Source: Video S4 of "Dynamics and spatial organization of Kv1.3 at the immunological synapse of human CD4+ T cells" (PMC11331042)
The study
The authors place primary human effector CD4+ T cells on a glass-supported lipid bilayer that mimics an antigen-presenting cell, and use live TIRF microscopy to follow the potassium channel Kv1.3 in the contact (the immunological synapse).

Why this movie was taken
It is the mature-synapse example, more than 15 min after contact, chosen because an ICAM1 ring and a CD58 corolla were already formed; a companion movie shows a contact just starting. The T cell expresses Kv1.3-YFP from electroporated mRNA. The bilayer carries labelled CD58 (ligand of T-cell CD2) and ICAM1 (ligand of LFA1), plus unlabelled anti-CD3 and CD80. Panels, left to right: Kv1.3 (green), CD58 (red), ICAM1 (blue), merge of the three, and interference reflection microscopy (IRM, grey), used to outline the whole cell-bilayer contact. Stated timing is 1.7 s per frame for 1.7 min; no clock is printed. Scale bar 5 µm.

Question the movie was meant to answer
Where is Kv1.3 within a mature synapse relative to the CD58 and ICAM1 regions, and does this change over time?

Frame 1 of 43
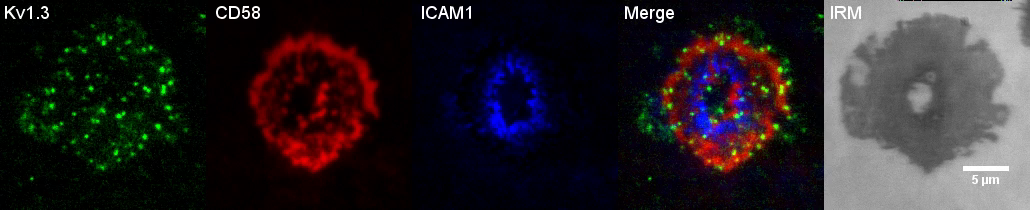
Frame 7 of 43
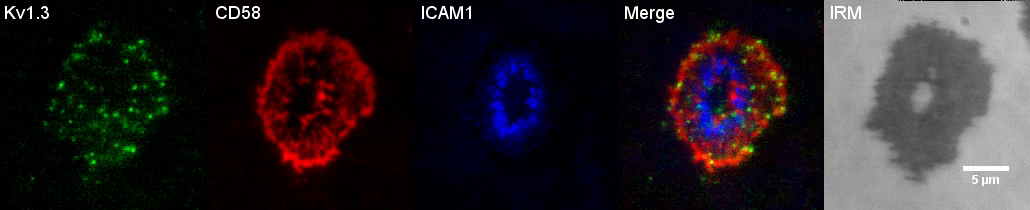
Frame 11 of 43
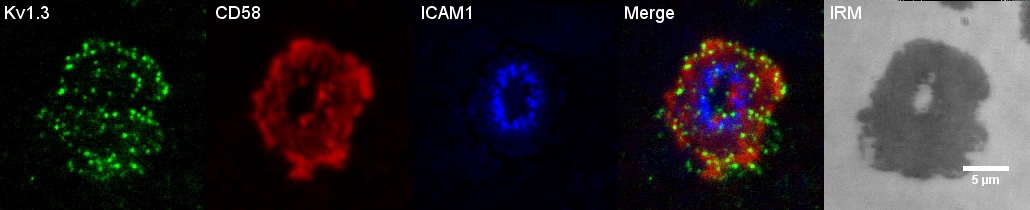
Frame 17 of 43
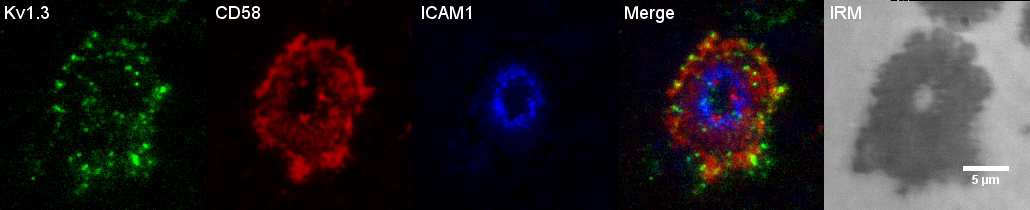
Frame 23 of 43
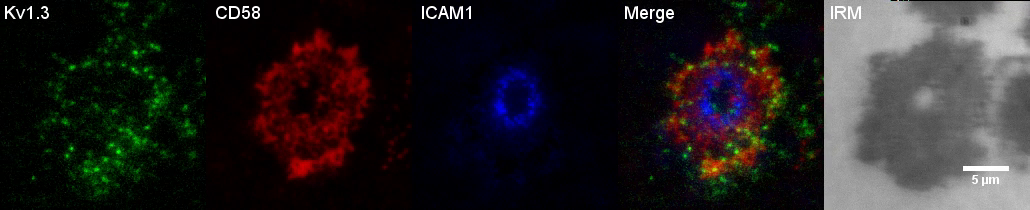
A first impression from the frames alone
A synapse called mature keeps contracting at its centre and becomes lopsided. Seen: the ICAM1 ring tightens (earlier measurements: crest spacing about 5.6 to 3.4 µm), the central gap shrinks (about 4.2 to 1.9 µm²), and the ring goes from near-central to sitting toward the upper near side, with more corolla and footprint below it. The outer edge meanwhile both retracts and expands, so the centre is not simply following the edge. Known: T cells can break synapse symmetry before moving, and this depends on actomyosin tension. Inference: the inner LFA1 zone may be contracting while the cell polarises. Neighbours arriving partway through are a competing cause, although tightening starts before the side neighbour touches.

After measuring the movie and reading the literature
Mature T-cell synapse: centre tightens, edge shifts sideways
In the one T cell filmed with a finished synapse and labelled rings, the inner adhesion ring keeps shrinking around a nearly fixed point while the contact area retracts on one side and spreads on the other, with neighbouring cells moving in at the same time.

What could not be tested comes first. No isolated mature cell with labelled ICAM1 is available, there is no actin or myosin reporter, and the movie ends before the cell could migrate. Everything below is 1 of 1 mature cell.

The first reader's measurements hold. The ICAM1 ring crest shrinks from 5.8 to 3.2 µm in diameter over 43 frames, and the interference-bright gap inside it from about 4.5 to 1.65 µm2. Both ring borders move inward, at a similar rate either side of short sharpness changes, so bleaching, focus or magnification do not explain it. The contact meanwhile falls from 215 to 153 µm2 and recovers to 211.

The ring also becomes eccentric. Its distance from the footprint centroid is 0.7 µm at first, 0.1 at frame 7 and about 3.1 at the end; a window excluding the side neighbour gives 3.0 µm. But the ring is not moving to the upper side. It shifts about 0.3 µm in the image while the footprint centroid moves 3.8 µm down: the upper edge retracts and the lower edge spreads.

Contraction and polarisation are not tightly linked. The ring shrinks in frames 1-10 without a rising offset trend and in 31-43 with flat offset; step changes are uncorrelated. In nascent Video S3, ICAM1 contracts while its offset falls. None of six mature S2 cells shifts by more than 7% of a diameter in 59 s. The same kind of Kv1.3 outline does detect S4's shift, 16% against 4% in S3. S2 cannot test the ring.

Neighbours are nearly as good a cause of lopsidedness as the cell itself. The top cell enters the crop at frame 11, 4.2 µm away, and is within 0.5 µm by frame 17, during the main rise; the side cell enters by frame 21, before the second rise. Against this, offset is already 1.0 µm at frame 10, the upper edge was already retracting, and it does not return when the top cell withdraws.

The paper prints this cell in Fig. 5B without comment and plots no ring size or position; its mature averages over 20 cells are flat. Myosin IIA is known to compact the ICAM1 ring and preserve symmetry, and that study found distributions unchanged from 3 to 30 min. Tension is reported to hold synapses together until cells leave. Actomyosin drive and coming migration remain inference. This is a real single example of known behaviours.

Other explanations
(a) Neighbours displace or steer the edge: about 40% as main cause. For: top cell enters the crop at fr 11, 4.2 µm away, and the gap narrows to 3.0 (fr 13), 1.7 (fr 15), 0.5 (fr 17), 0.3 µm (fr 19), near zero by fr 25, matching the main first rise of offset; the side cell enters by fr 21 and offset rises again. Close approach is thus earlier than a visible bridge at fr 23-24. Against: offset is already 1.04 µm at fr 10, before the top cell is in the crop, and 2.0 µm at fr 15 with a 1.7 µm gap; the upper edge retracts from fr 5-10; when the top cell withdraws (gap 3.5 µm at fr 43) the upper edge does not re-extend. An unseen approach just outside the crop or contact above the imaging plane is not excluded. (b) Ordinary lamellar fluctuation rather than committed symmetry breaking: about 30%, overlapping with the others; offset plateaus from fr 32 and the cell does not leave. (c) Bleaching or dimming alone for ring shrinkage: about 5%; contrast falls but both borders move in. (d) Focus, scale or display artefact: about 3%; slope steady through blur changes and footprint does not scale with the ring. (e) Stage drift: cannot make the relative offset; could affect only the claim that the centre is stationary.

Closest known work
Nearest: PMC3421155 (opened). Mouse T cells on ICAM-1/pMHC bilayers: contact contracts from 100 to 70 µm2 between 3 and 12 min; control ICAM1 peak-to-peak 2.3 µm, 4.4 µm after myosin IIA knockdown; symmetry breaking of ICAM1 scored over time; knockdown breaks symmetry about eight times faster. Same: myosin-dependent ring compaction, and symmetry breaking, on bilayers. Differs: distributions reported unchanged from 3 to 30 min (counts against ongoing contraction as a rule); contraction there stabilises. Left as new: only one human example, with a CD58 corolla, of a formed ring shrinking round a nearly fixed centre while the edge relocates. PMC7049817 (opened): WASP/myosin tension keeps symmetry and its loss precedes motility; lamellar fluctuations persist in stable synapses; against contraction as the breaking step. PMC5775504 (opened): human T cells alternate between synapse and kinapse. Sims 2007, Cell: seen only as a citation. PMC5560663, PMC5778112: abstracts only.

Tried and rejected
Focus or scale change: rejected, slope steady across blur changes. Dimming alone: rejected, both borders move in. Edge retraction driving the ring: not supported, area recovers while the ring shrinks (rho 0.20, p = 0.20). Ring travelling upward: rejected, about 0.3 µm in the image. Coupling of contraction steps to offset steps: not found (rho -0.24, p = 0.13). Offset as product of including neighbour area: rejected by common window. My first claim that offset reached 2 µm well clear of the top neighbour was narrowed: the gap was then only 1.7 µm and closing. Real-time rates abandoned.

